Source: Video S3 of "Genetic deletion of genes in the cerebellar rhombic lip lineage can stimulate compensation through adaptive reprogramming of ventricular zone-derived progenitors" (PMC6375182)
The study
The authors delete Gli2, the main activator of Sonic Hedgehog signalling, in granule cell precursors of the mouse cerebellum using Atoh1-Cre. They ask how Nestin-expressing progenitors (NEPs), a separate cell lineage, behave in these mutants.

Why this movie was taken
It is one of three live-imaging movies; the others show a control and a mutant slice at lobule 2/3. This one shows a living sagittal slice (cut at 250 µm) of the vermis, lobule 1/2, from a postnatal day 8 mutant (Atoh1-Cre/+; Gli2 flox/flox; Nes-CFP/+). Single panel, greyscale: native CFP fluorescence from the Nes-CFP reporter, marking NEPs and cells recently derived from them. Confocal stacks every 5 min for about 4 h (the main text and figure legend say about 6 h). The tissue includes the external granule cell layer (EGL), Purkinje cell layer and internal granule cell layer (IGL), but nothing is labelled in the frames. No clock or scale bar is printed.

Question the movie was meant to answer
Do CFP+ cells move within this region of the mutant slice, and if so, where and in which direction?

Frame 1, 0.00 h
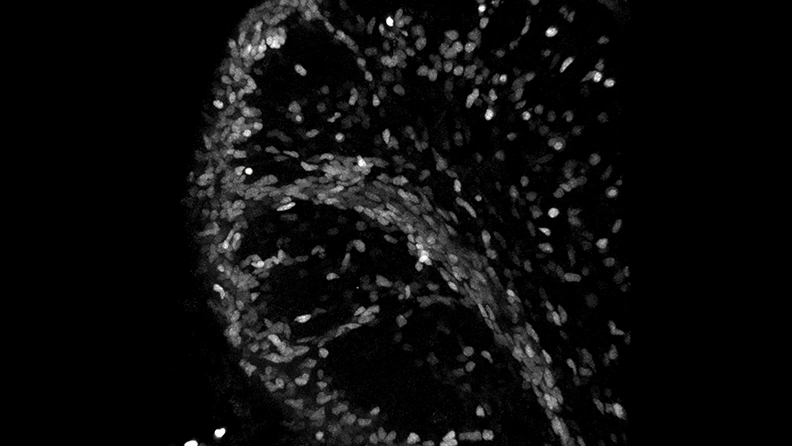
The system is the postnatal cerebellar cortex partway through building its granule neurons. Normally, granule cell precursors proliferate in the EGL under Sonic Hedgehog from Purkinje cells, then their daughters migrate inward to the IGL. NEPs are a separate lineage in the Purkinje cell layer and white matter, making mainly astroglia and, in white matter, interneurons; after EGL injury they expand, enter the EGL and replace lost precursors [PMC12342822]. Here deleting Gli2 weakens the precursors themselves, and the movie asks whether NEPs respond by moving.

At the start, CFP+ cells crowd along the outer margin. In the study's control slice (another lobule) a thinner band, probably the Purkinje cell layer, sits beneath a broad, almost CFP-free outer layer. Here no such layer shows, so the crowded margin probably spans the Purkinje cell layer and a thin EGL. A dense stream of elongated, aligned cells, possibly in white matter, joins it from deep tissue. Thinner chains also reach toward it, while deeper cells are mostly rounder and scattered. The dark gaps probably hold unlabelled cells.

Such alignment suggests guided migration, though packing along a fibre tract or fissure could produce it too, and one frame gives no direction. CFP can also persist in recent descendants, so not every bright cell need still be a progenitor.

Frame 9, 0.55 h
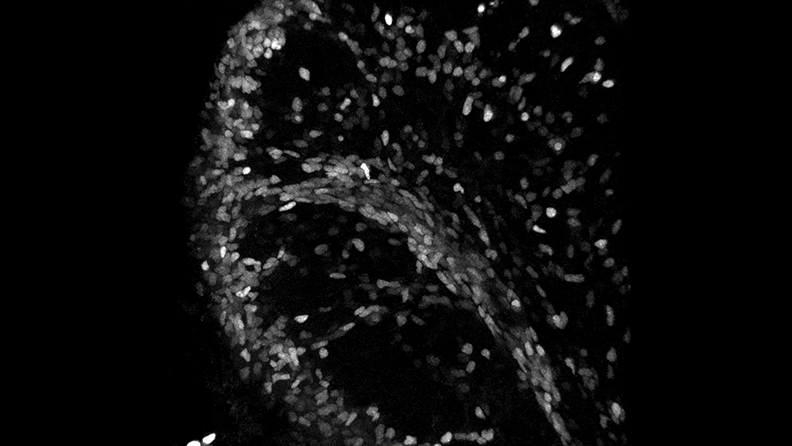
CFP+ cells are actively rearranging in the outer margin, while many rounder, deeper cells barely shift, so slice drift alone cannot explain the movement. In the lower margin, one bright cell starts near the outer edge, straightens from a bent shape and moves inward by about two cell lengths in some 20 minutes, then nearly stops. Another, near the base of the lower thin chain, probably also shifts inward by more than a cell length. Neighbours shift along the margin or slightly outward, so traffic there is mixed, probably as cells squeeze past unlabelled precursors and glial fibres. Where the stream meets the margin, an elongated cell also seems to move inward along a strand.

The stream keeps its shape and alignment, and most of its crowded, similar cells cannot be followed. One brighter cell inside it can: it stretches along the stream and slides about one cell length toward the margin. Motility now supports migration over passive packing, but one outward cell is not yet a flow of NEPs from deep tissue to the EGL. Some apparent exchange may be cells moving in depth.

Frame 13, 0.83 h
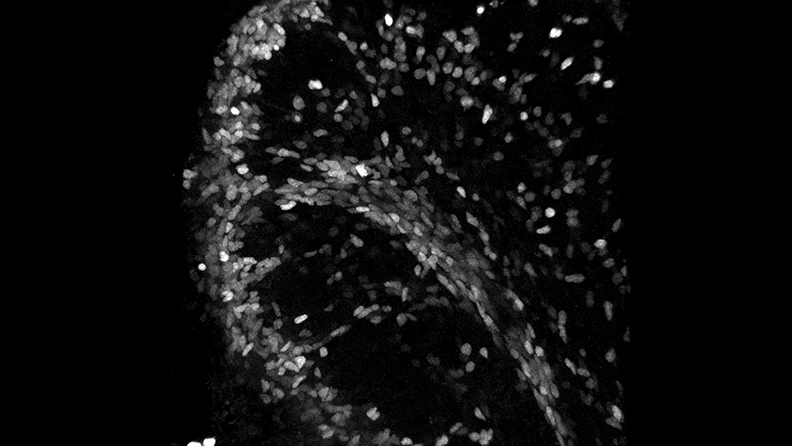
CFP+ cells keep rearranging most where the stream meets the outer margin, and that junction now looks less continuous. A gap narrower than a cell length opens between the stream's end and the margin by about 0.7 h and persists, while a curved file of elongated cells becomes clearer along the margin just beneath it. Cells may be turning from the stream's path onto the margin, but the gap appears in a single five-minute step, so movement in depth or a small focus change could produce the same pattern. New CFP+ cells also appear at the outermost edge beside the junction, without a visible route.

Individual cells take different directions. The brighter stream cell slides a further fraction of a cell length toward the margin, and a cell in the lower thin chain also creeps most of a cell length toward it, so two cells are moving outward along aligned paths. In the sparsely labelled area above the stream, a bright cell shifts inward by about one cell length in a few minutes, changes shape and then stalls while its neighbours stay put, consistent with saltatory migration. The lower-margin cell that moved inward earlier now edges back outward, so that step looks like wandering rather than committed travel. The stream as a whole shows no clear net flow.

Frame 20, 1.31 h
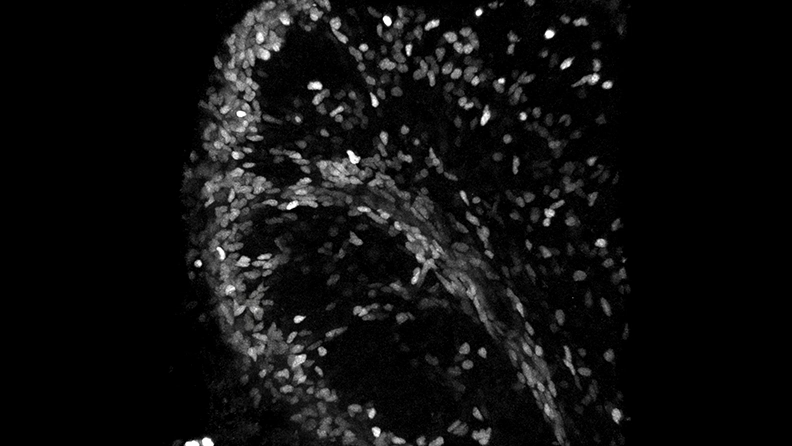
CFP+ cells are now moving off the tracks as well as along them. The clearest case is a bright cell on the outer face of the stream. Over about half an hour it shifts in small steps, up to about 1.5 cell lengths, away from the stream and slightly toward the margin, then becomes elongated. In the sparse area above, a dimmer cell stretches and travels inward by over one and a half cell lengths from about 1.0 h, until it touches the bright cell that moved there earlier. Inside the stream, the brighter cell keeps sliding slowly outward, about two and a half cell lengths in all since the start, while the outward creep in the lower chain stops.

On the stream's opposite, concave side, a short oblique file of elongated cells becomes distinct from about 1.1 h and persists. It could be a branch leaving the stream or cells joining it. At the inner edge of the margin, a compact clump loosens into separate spindle-shaped cells lying perpendicular to the surface, and similar cells appear above the junction. This fits radial movement along glial fibres, probably Bergmann glia, but the cells could be entering or leaving.

The earlier gap at the junction is now largely bridged, so it did not last. Most deep cells barely shift, and net flow remains unresolved.

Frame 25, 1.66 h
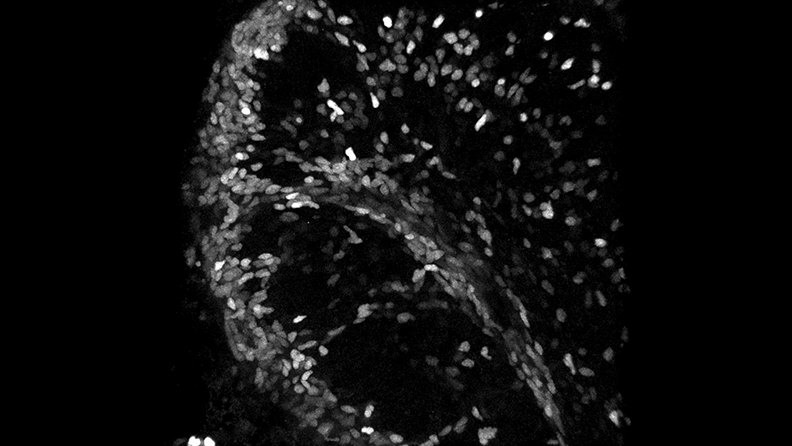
CFP+ cells keep migrating individually, in bursts. The clearest case is the bright cell in the sparsely labelled area above the stream: it advances inward and toward the stream by about two cell lengths in some 15 minutes, slides past the dimmer neighbour, stretches out and then stalls. Other neighbours stay put, which fits saltatory migration by a motile precursor or young descendant. The bright cell that had left the stream's outer face has meanwhile nearly stopped. Within the stream, the outward-sliding cell gains about another half cell length by 1.4 h, then stalls near the stream's end without reaching the margin.

On the outer face, the compact clump loosens into overlapping spindle-shaped cells, forming a nearly continuous file toward the margin by about 1.6 h. This suggests cells spreading outward along a shared path, though cells already ahead of the clump may simply have linked up with it. In the lower margin, the wandering bright cell now travels about one cell length along the surface, so movement there can be tangential as well as radial.

The oblique file on the concave side shortens as its cells overlap, but one elongated cell keeps the same oblique line, so the path may outlast the file. The main stream still shows no resolvable net flow.

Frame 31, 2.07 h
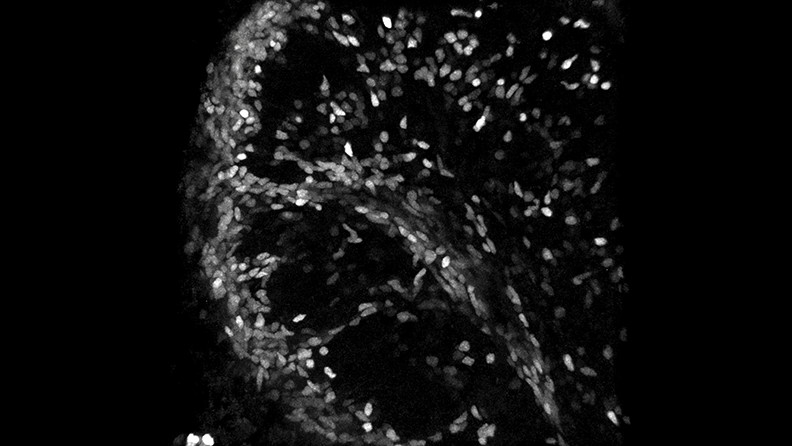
CFP+ cells keep making short, independent moves, and one of them is now deep in the tissue. An elongated cell in the sparsely labelled region beyond the stream travels about one and a half cell lengths between 1.8 and 2.1 h, roughly parallel to the outer margin, while most of its neighbours stay put. Deep cells are therefore not uniformly static, and this one is not heading for the EGL.

On the stream's concave edge, a bright cell moves about one cell length into the stream and away from the margin, then stalls. Near the stream's end, probably the same cell that had slid outward now reverses and edges inward by about half a cell length, so movement along the stream is not one-way even for a single cell. In the lower margin, a bright cell steps inward into the sparsely labelled tissue and nearly stops, while another rounds up and shifts along the outer surface. Such step-and-pause movement fits saltatory migration.

The radially aligned spindle cells form clearer files, but their inner tips do not advance. A thin chain between the lower margin and deeper cells becomes more continuous, possibly a shared path. With moves inward, tangential and deep, net flow toward the EGL remains undemonstrated.

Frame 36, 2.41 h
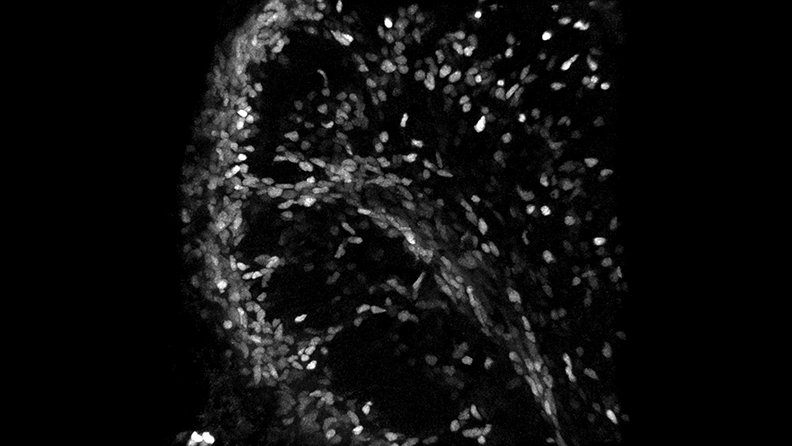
CFP+ cells keep repositioning in short steps, and one now travels steadily inward. Near the stream's end, the cell that had reversed slides more than a cell length along the stream, away from the margin, while neighbouring cells hold position. This is guided movement along the stream, but in the wrong direction for supplying the EGL.

The bright cell that had left the stream's outer face narrows over about 20 minutes and is only faint by 2.4 h. It probably slid in depth or beneath the stream, since a sideways move should be traceable. Above it, the bright cell that had advanced inward fades in place, while its smaller neighbour bends, shifts about one cell length outward and slightly toward the stream, then begins to dim. Another thins from a spindle into a thread, probably squeezing through a tight space or extending a process.

Where the stream nears the margin, the strands loosen into separate spindle cells. On the concave face, one elongated cell and a small bright group edge inward by about half a cell length while nearby margin cells hold position, so drift does not explain it. The thin chain from the lower margin loosens too, and two bright cells at its inner end begin to slide apart. The radial spindle cells stay in place, and no net flow toward the EGL is evident.

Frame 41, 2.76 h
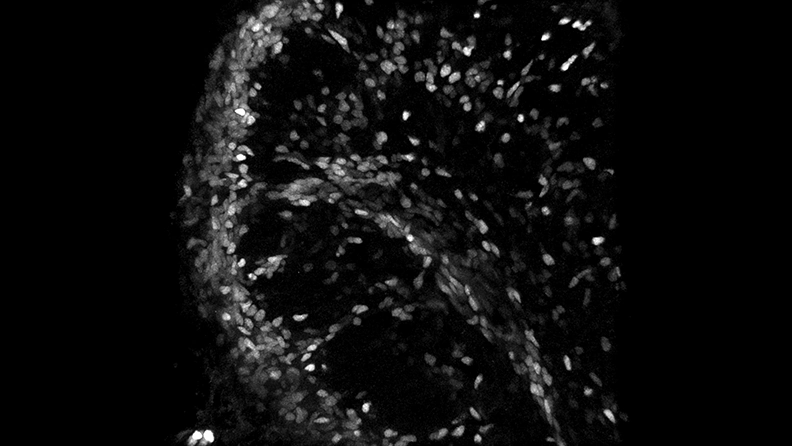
CFP+ cells change shape and contacts more than most of them travel. At the junction, the stream's separate end strands draw together into a compact bundle of elongated, overlapping cells, while the file linking it to the margin fades from about 2.55 h to a few dim cells. The connection therefore loosens a second time. Much of this appears in one step across the margin and deeper tissue, so a small focus shift may contribute.

Two cells clearly migrate, both inward. In the stream, the cell already moving away from the margin gains about another cell length. At the inner end of the thin chain, one of the two bright cells leaves its partner, stretches and travels about one and a half cell lengths farther from the margin by 2.7 h, stopping against a stationary dimmer cell. The chain's line is therefore used as a path, here leading away from the EGL.

Nearer the margin, the chain regains continuity, so its earlier loosening was temporary; its cells there hardly advance, suggesting that stretching re-linked them. The clump near the inner margin also stays put as its cells rearrange. The thread-like cell in the sparse area above the stream disappears by 2.7 h, probably in depth. Net movement toward the EGL remains undemonstrated.

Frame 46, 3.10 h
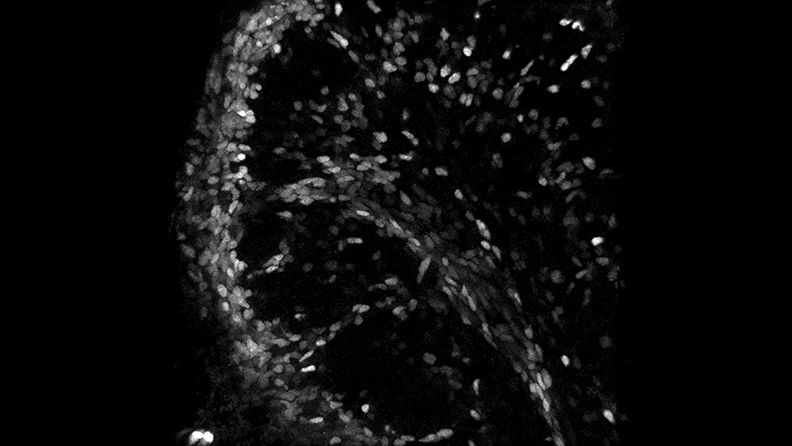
CFP+ cells are using the thin chain at the lower margin as a path, in a direction away from the EGL. One bright cell near the chain's outer end lengthens along it, advances inward by about one cell length by 2.97 h, then stalls. Behind it, elongated cells line up between margin and chain, strengthening that link. After the inward move at the chain's inner end, this is a second sign that the chain can guide migration, though two cells do not make a flow. In the stream, the inward-moving cell gains a fraction of a cell length more.

Just above the chain, a bright cell that had held its place since the start shrinks and dims toward a bright point. It could be condensing and dying, or leaving in depth.

The clump at the inner margin unpacks into a thin oblique file. Its outermost bright cell fades and a narrow tail toward the margin remains, as if cells were sliding inward past each other, though movement in depth is equally possible.

On the stream's concave face, a teardrop-shaped cell sends a thin tip to a bright cell at the stream's edge; the two lie end to end and look like one long spindle by 3.0 h, so contact or overlap is as likely as one cell stretching. The stream's bundled end holds together while the strand above it fades. Movements remain individual, with no net outward flow evident.

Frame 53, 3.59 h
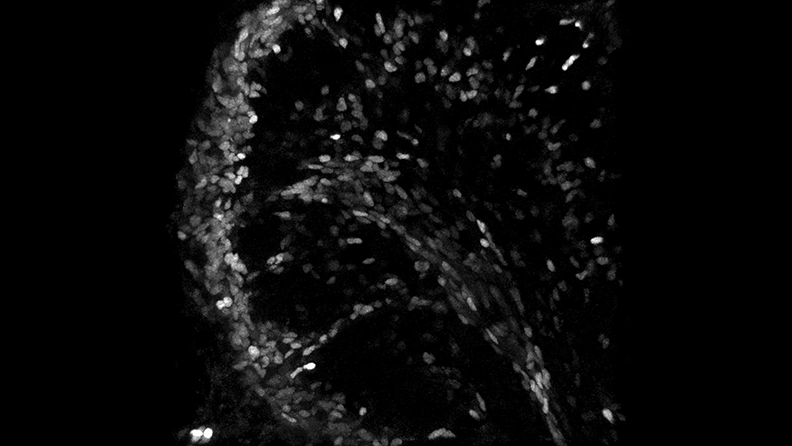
CFP+ cells continue to use local paths, and the clearest traveller still heads inward. The stream cell that reversed earlier moves about one and a half cell lengths farther from the margin, making about four and a half since 2.1 h, while a bright neighbour beneath it stays put. This is sustained, guided migration along the stream, away from the EGL.

The spindle at the stream's concave side shortens from about 3.2 h, rounds up to a broad, mottled body with a small tail by 3.5 h and looks two-lobed at 3.6 h. Rounding before division would look like this, as might a dying cell beginning to break up. The bright point above the chain disappears by about 3.3 h.

In the chain off the lower margin, elongated cells line up end to end and creep inward by only a fraction of a cell length, slower than the earlier step. Beside it, a compact bright cell appears just ahead of the inner end of a stalled one by 3.5 h; because it first appears separate, arrival from depth is likelier than division. Another appears above the stream at 3.2 h and stays.

The inner-margin file loses its tail and becomes a compact clump without advancing, weakening the idea that its cells were sliding inward. The stream's end stops farther short of the margin as the dim cells between them fade, with no visible net flow toward the EGL.

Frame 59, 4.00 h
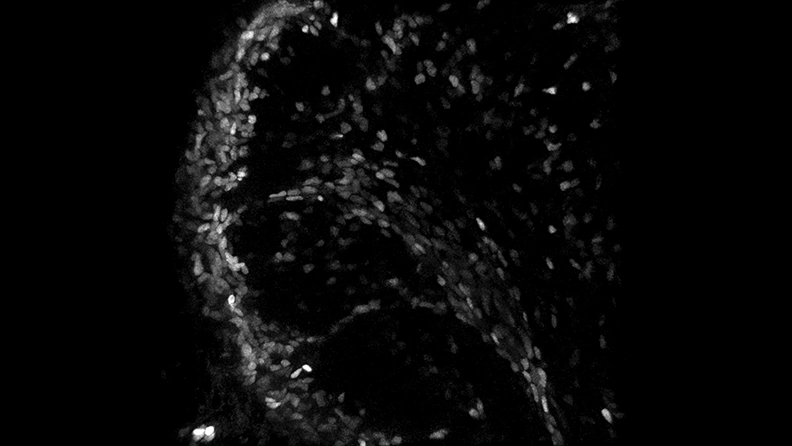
CFP+ cells keep moving individually, and the stream gives no sound sign of outward movement. From about 3.7 h its broad end narrows into two thin files of spindle cells, but the gap to the margin is now about two cell lengths wide. A bright tip appears closer to the margin only at 4.0 h, where a dim cell already lay, so brightening is as likely as advance. Opposite, margin cells turn into spindles, some pointing at the tip, and no cell is seen to cross. Meanwhile the tracked stream cell moves almost another cell length inward, away from the margin.

The rounded cell on the concave side separates into two small bodies by 3.7 h, and both are faint by 4.0 h. Division and fragmentation of a dying cell remain possible.

In the lower margin, the outer cell of a bright pair moves about one cell length inward onto its neighbour by 3.9 h, and they then lie one behind the other along the margin. The thin chain narrows and dims toward the margin while its inner group barely shifts, so sustained inward traffic is not supported.

Deep cells and the stream fade while the margin stays bright, so deep tissue is probably leaving the imaged depth. Over four hours, CFP+ cells are clearly motile in several directions, but net recruitment from deep tissue to the EGL remains unproven.

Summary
NEPs normally make mainly astroglia and interneurons; in other work, after EGL injury, they can enter the EGL and replace lost precursors [PMC12342822]. Here Gli2 loss weakens the precursors themselves. CFP+ cells crowd the outer margin, probably the Purkinje cell layer plus a thin EGL, while an aligned stream and a thin chain link deeper tissue to it (0 h). Cells move individually in bursts: inward and back out in the lower margin (0–0.83 h), off the stream's outer face (by 1.31 h), through the sparse tissue above it (by 1.66 h) and parallel to the margin in deep tissue (1.8–2.1 h). Along the chain, one cell creeps outward (0.55–1.1 h) and two step inward (2.3–2.7 h and by 2.97 h). The longest track is in the stream: a cell slides about three cell lengths outward by 1.4 h, stalls, and then probably the same cell moves about six cell lengths inward by 4.0 h. The stream's junction with the margin opens at 0.7 h, bridges again by 1.3–2.4 h, loosens from about 2.55 h and is widely open by 3.6 h. The stream and chain keep their courses while their cells rearrange, probably because unlabelled fibres guide them. Many deep cells barely move.

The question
Partly. CFP+ cells do move within lobule 1/2 of this mutant slice: neighbours take different paths while many deep cells stay put, so drift cannot explain it. Movement occurs in the outer margin, in and beside the stream, along the thin chain and in sparse deep tissue. Directions are mixed: inward, outward, and parallel to the surface. The best outward evidence is the stream cell at 0.2–1.4 h, but it stops short of the margin, and the longest directed run, in the stream from about 1.8 h, is inward. The frames at 1.31, 2.07, 3.10 and 4.00 h show the changing junction; no cell is seen to cross its gap. Net recruitment into the EGL is not shown. Crowding and movement in depth limit tracking. From about 2.4 h deep tissue and the stream lose over half their signal while the margin hardly dims, so late fading and the final gap are probably partly loss of imaged depth. No control is shown here.

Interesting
1. Traffic in the stream is two-way. One cell runs outward, pauses, and probably the same cell then runs farther inward. NEPs may patrol a fibre tract rather than follow a single cue to the EGL. I am fairly sure of both runs, less sure that it is one cell. Tracking sparsely labelled NEPs in full 3D stacks, in mutant and control, would test whether outward runs outnumber inward ones.

2. The thin chain keeps its course from 0 to 4 h, although its continuity varies; one cell moved outward along it and two inward. It may be a shared scaffold, such as glia, axons or a vessel, rather than a one-way route. I am moderately sure of the persistence and unsure of the scaffold. Co-labelling these structures, then cutting the chain with a laser, would test it.

3. Spindle-shaped cells at the inner margin align radially (1.3–2.4 h) without their inner tips advancing. They could be pausing migrants or differentiating Bergmann glia. The alignment is fairly clear, identity is not. Fate mapping with Sox2, BLBP and Atoh1 staining after imaging would separate these possibilities.

